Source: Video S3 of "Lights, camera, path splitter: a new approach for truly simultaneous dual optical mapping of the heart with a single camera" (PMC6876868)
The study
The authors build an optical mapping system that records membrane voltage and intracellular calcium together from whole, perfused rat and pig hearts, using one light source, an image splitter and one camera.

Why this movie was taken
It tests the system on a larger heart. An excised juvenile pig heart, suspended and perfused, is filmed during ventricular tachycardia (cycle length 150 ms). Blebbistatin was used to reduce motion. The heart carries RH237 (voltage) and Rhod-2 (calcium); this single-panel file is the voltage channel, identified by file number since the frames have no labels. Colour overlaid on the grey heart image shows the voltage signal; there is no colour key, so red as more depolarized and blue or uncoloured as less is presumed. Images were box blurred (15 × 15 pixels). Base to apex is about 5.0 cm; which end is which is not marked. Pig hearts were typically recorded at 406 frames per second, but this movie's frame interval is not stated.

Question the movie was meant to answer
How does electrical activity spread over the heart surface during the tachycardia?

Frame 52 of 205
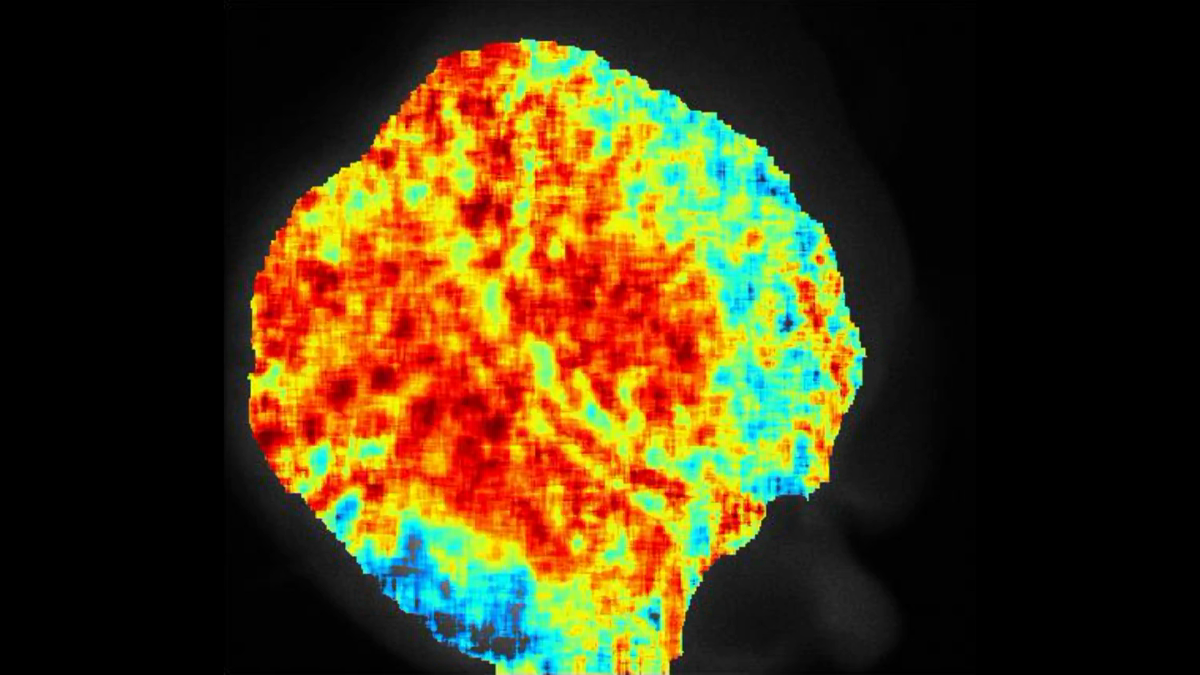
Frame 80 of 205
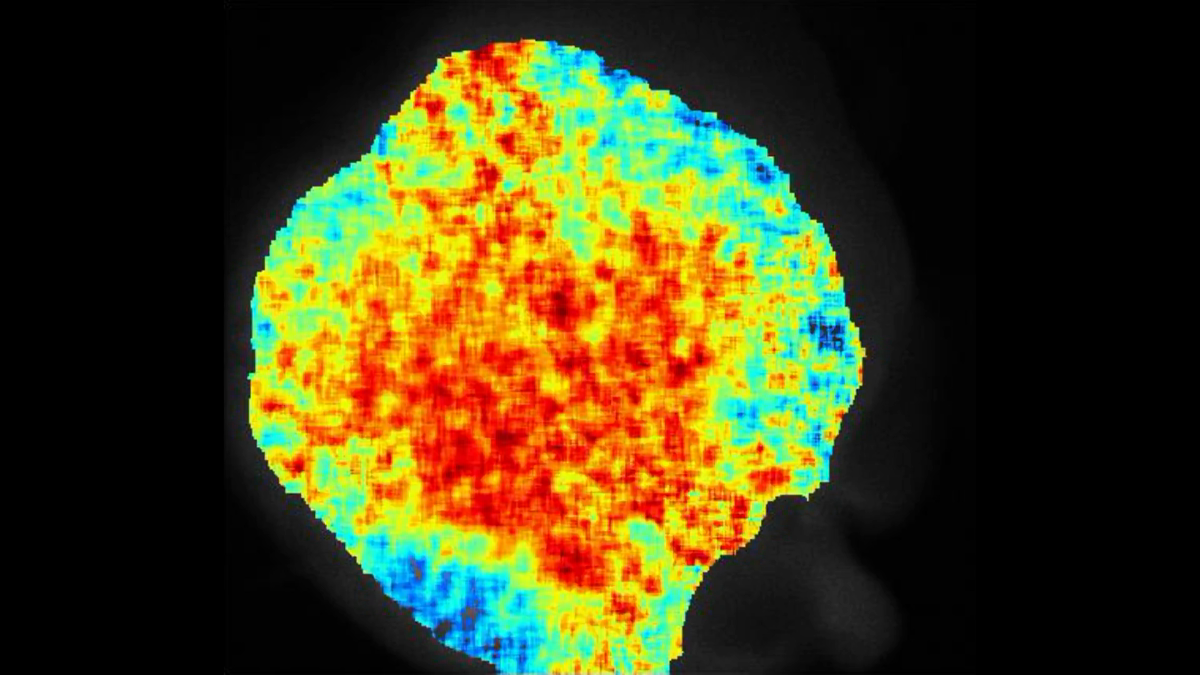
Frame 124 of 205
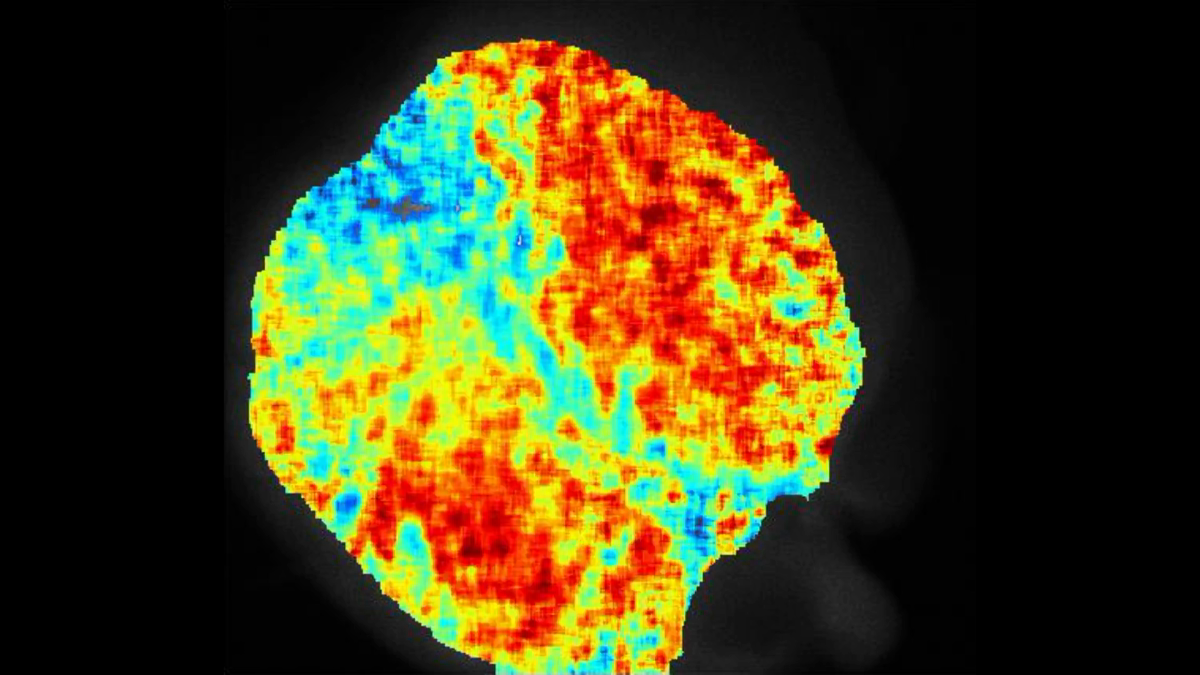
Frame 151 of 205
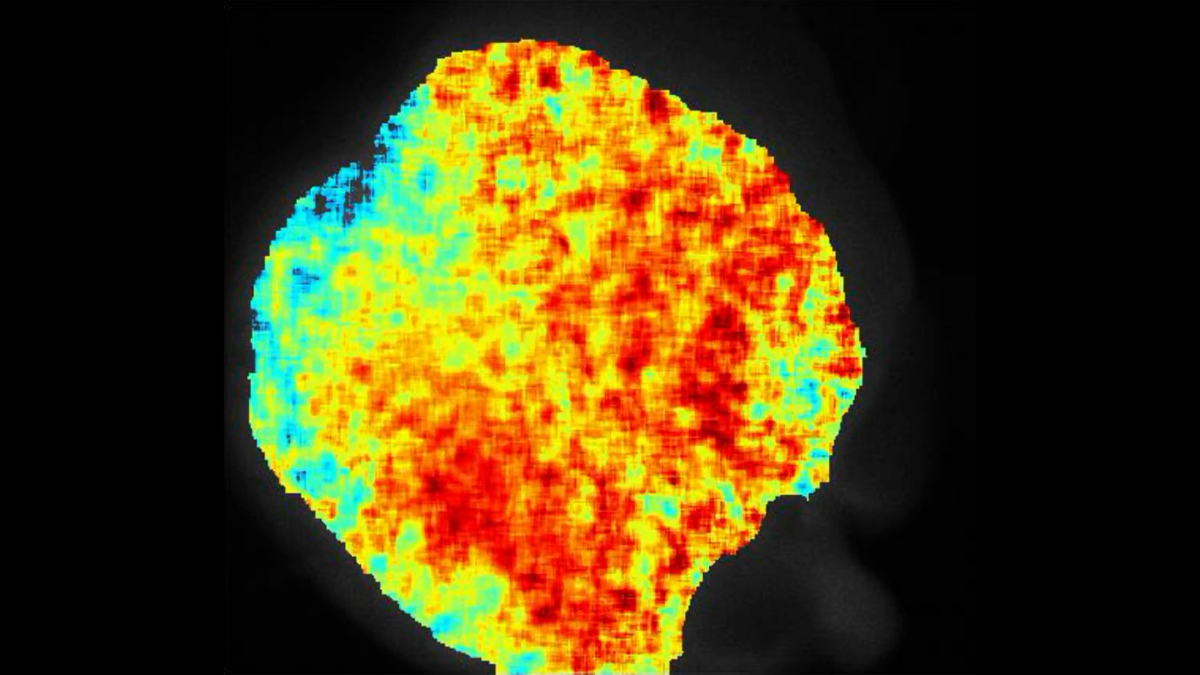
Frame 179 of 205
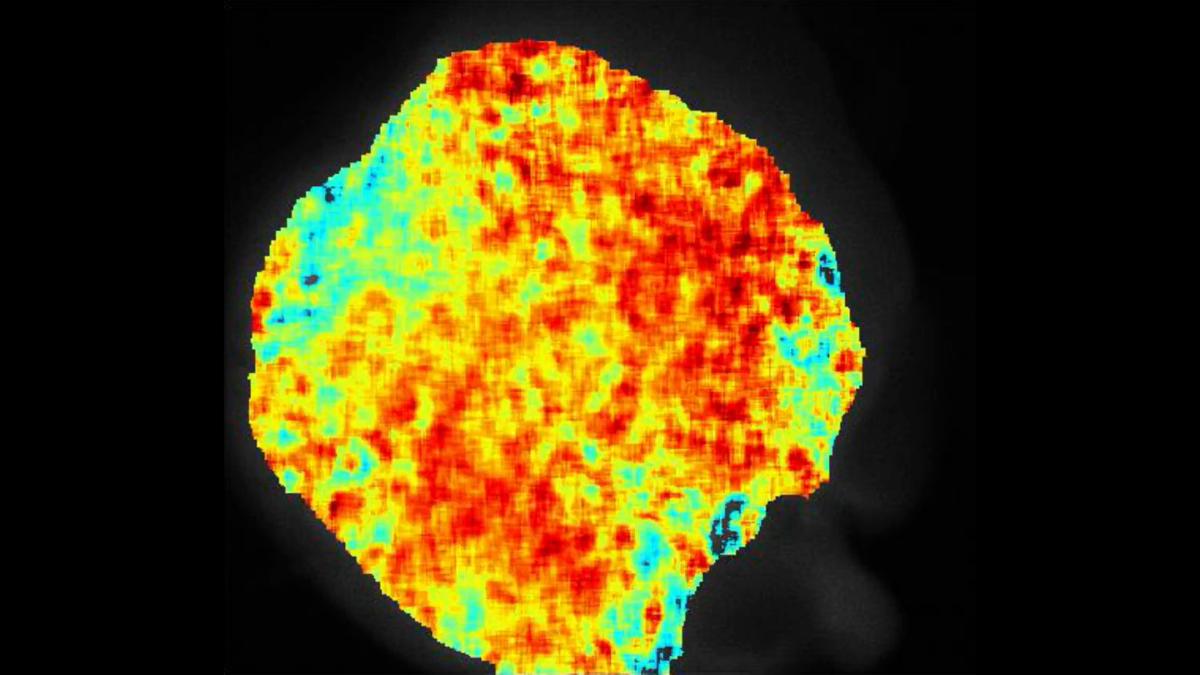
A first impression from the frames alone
A second rhythm of about 12 frames runs beside the 13.9-frame tachycardia. Seen: the strip is bright between low-signal muscle near frames 47, 117-129 and 187-199, but merges with depolarized muscle near 82-94 and 152-175. It is low between depolarized regions at 123-124, 193 and 205. These opposed-phase episodes recur about 76 frames apart, which fits a rhythm of about 12 frames beating against 13.9. Inference: locally conducted action potentials should not slip phase while muscle on both sides stays locked, so this is probably motion. A dissociated atrium or the neighbouring lobe beating faster, or pulsatile perfusion, could drive it. If it is a chamber, the heart holds two independent rhythms and blebbistatin did not silence the mechanical one. Frame sampling could also alias a faster rhythm.

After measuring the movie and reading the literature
The odd stripe is the heart shaking
A diagonal stripe on this pig heart flickers out of step with the tachycardia, most likely because the heart or camera view moves very slightly at its own steady rate, so that bright-dark borders look as if they change voltage.

Neither raw fluorescence, nor an atrial recording, nor a pump rate is available, so what drives the second rhythm cannot be settled. Its nature can be tested, in one heart.

What is seen. One excitation wave enters at the upper left and crosses the ventricle every 13.9 frames. A diagonal strip and the rim by the notch do not simply follow it: at times they are bright while muscle rests, at times dark while it is depolarized. Spectra show the tachycardia and two further lines, at 11.94 and 7.97 frames. The 12-frame line lies on narrow edge-like bands and is nearly absent from broad muscle. The strip carries both rhythms, with the tachycardia still slightly larger; only the rim is dominated by the second. The beat is about 85 frames rather than 76.

Why it is not electrical. Voltage and calcium were filmed simultaneously through one lens. In 14 of 14 tachycardia beats the channels agree in sign, calcium 18-26° later, as excitation-contraction coupling requires. In 17 of 17 complete 12-frame cycles they are opposed, within 20° of a half cycle, with no pixel selection. This laboratory analyses voltage inverted and calcium upright, so a shared change in raw brightness should look exactly like this. Within the voltage movie the phase takes two values half a cycle apart. A small sideways shift acting on the brightness gradient explains 35% of the voltage pattern and 27% of the calcium pattern, against null maxima of 16% and 15%, with the sign reversed between channels; tachycardia does not pass this test.

Limits. Much variance remains unexplained, 24% of unselected pixels are not opposed, and consecutive cycles are not independent. The shift was inferred, not tracked.

Cause, untested. The reader's guess of motion is supported; a second beating chamber is not. Two lines in a 3:2 ratio with different displacement axes suit a pump, vibration or swinging preparation better than one chamber, and the neighbouring lobe's peak barely stands out. Frame skipping may alias a faster vibration, and a 7:6 relation to the tachycardia is within error, so full independence is unproven.

The paper's text, viewed figures and supplement do not mention it. It is an instance of the motion artefact reviewed in PMC10952556. The lesson is modest: local timing along this strip and rim should not be read as physiology, and the paired calcium channel offers a simple sign test.

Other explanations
- Independent electrical rhythm in the strip, 2-3%. For: distinct, fairly steady period. Against: V-Ca opposition in 17 of 17 cycles, half-cycle sign flips, gradient dependence, VT still in the strip.
- Motion driven by a separately beating chamber, about 15%. For: the lobe in the calcium movie has its highest peak near 0.082/frame; but that is only 3.5 times the median amplitude, with several other peaks at 3.1-3.4, and shared motion would do the same. Against: the 7.97-frame line is 3/2 of the 11.94-frame line, so one periodic chamber would need a 24-frame cycle with almost no fundamental (0.004). Needed test (atrial electrogram) cannot be run.
- Pump pulsation, bench vibration or pendulum swing, about 65%. For: two narrow lines with different displacement axes, suspended heart, larger perfusion system. Against: constant-pressure perfusion and no pump described. Needed test (pump stop or rate change) cannot be run.
- Aliasing of a faster vibration. Not excluded. 150 ms per 13.9 frames implies about 10.8 ms/frame, so frames were probably skipped from a roughly 406 fps recording; the true frequency is unknown.
- Locking to VT at 7:6 and 7:4. Ratios 1.164 and 1.744 are within error of 1.167 and 1.75, so independence from VT is not proven.
- Dye crosstalk, under 3%. It would invert VT as well; VT is upright in 14 of 14 beats.
- Uniform light-intensity modulation, under 5%. It would be broad and of one sign, not edge-bound and two-signed.
- Decoding or overlay scaling, under 2% as the cause. The lines recur, opposed, in a separately rendered channel.

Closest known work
- PMC10952556 (Optical mapping of contracting hearts; opened): nearest. Same: movement over uneven dye or illumination makes a pixel sample different fluorescence, possibly exceeding the action-potential signal; shared artefacts can be cancelled with two emission bands; artefacts are smaller with calcium dyes, as seen here. Differs: it treats the heart's own contraction, not a second mechanical frequency in a blebbistatin-treated heart. What is left as new: only this instance, and use of the V-Ca sign as a check; not a new phenomenon.
- PMC8586513 (KairoSight, same lab; passages opened): gives the voltage-inverted, calcium-upright convention; no such rhythm in the passages read.
- PMC6224482, PMC7264405, PMC9172765 (motion tracking; search abstracts only, not opened): same artefact class.
- Searches for pump pulsation, rig vibration or atrioventricular dissociation in optical mapping gave no closer match.

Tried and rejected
- Display or decoding effect: rejected, as the lines recur in the separately rendered calcium movie.
- Tracking motion in the grey underlay: impossible, it is effectively static.
- First transfer of the strip ROI to the calcium movie used a wrong offset (a check 'strip Ca' row, to be ignored); corrected in a check.
- Lobe as the driver: its peak is not clearly above other peaks.
- Same line in the rat movies: no counterpart; rat 0.030 line not coherent between channels.
- Alternans (0.036) and period-3 (0.024, 0.048) peaks are weak and were not pursued.

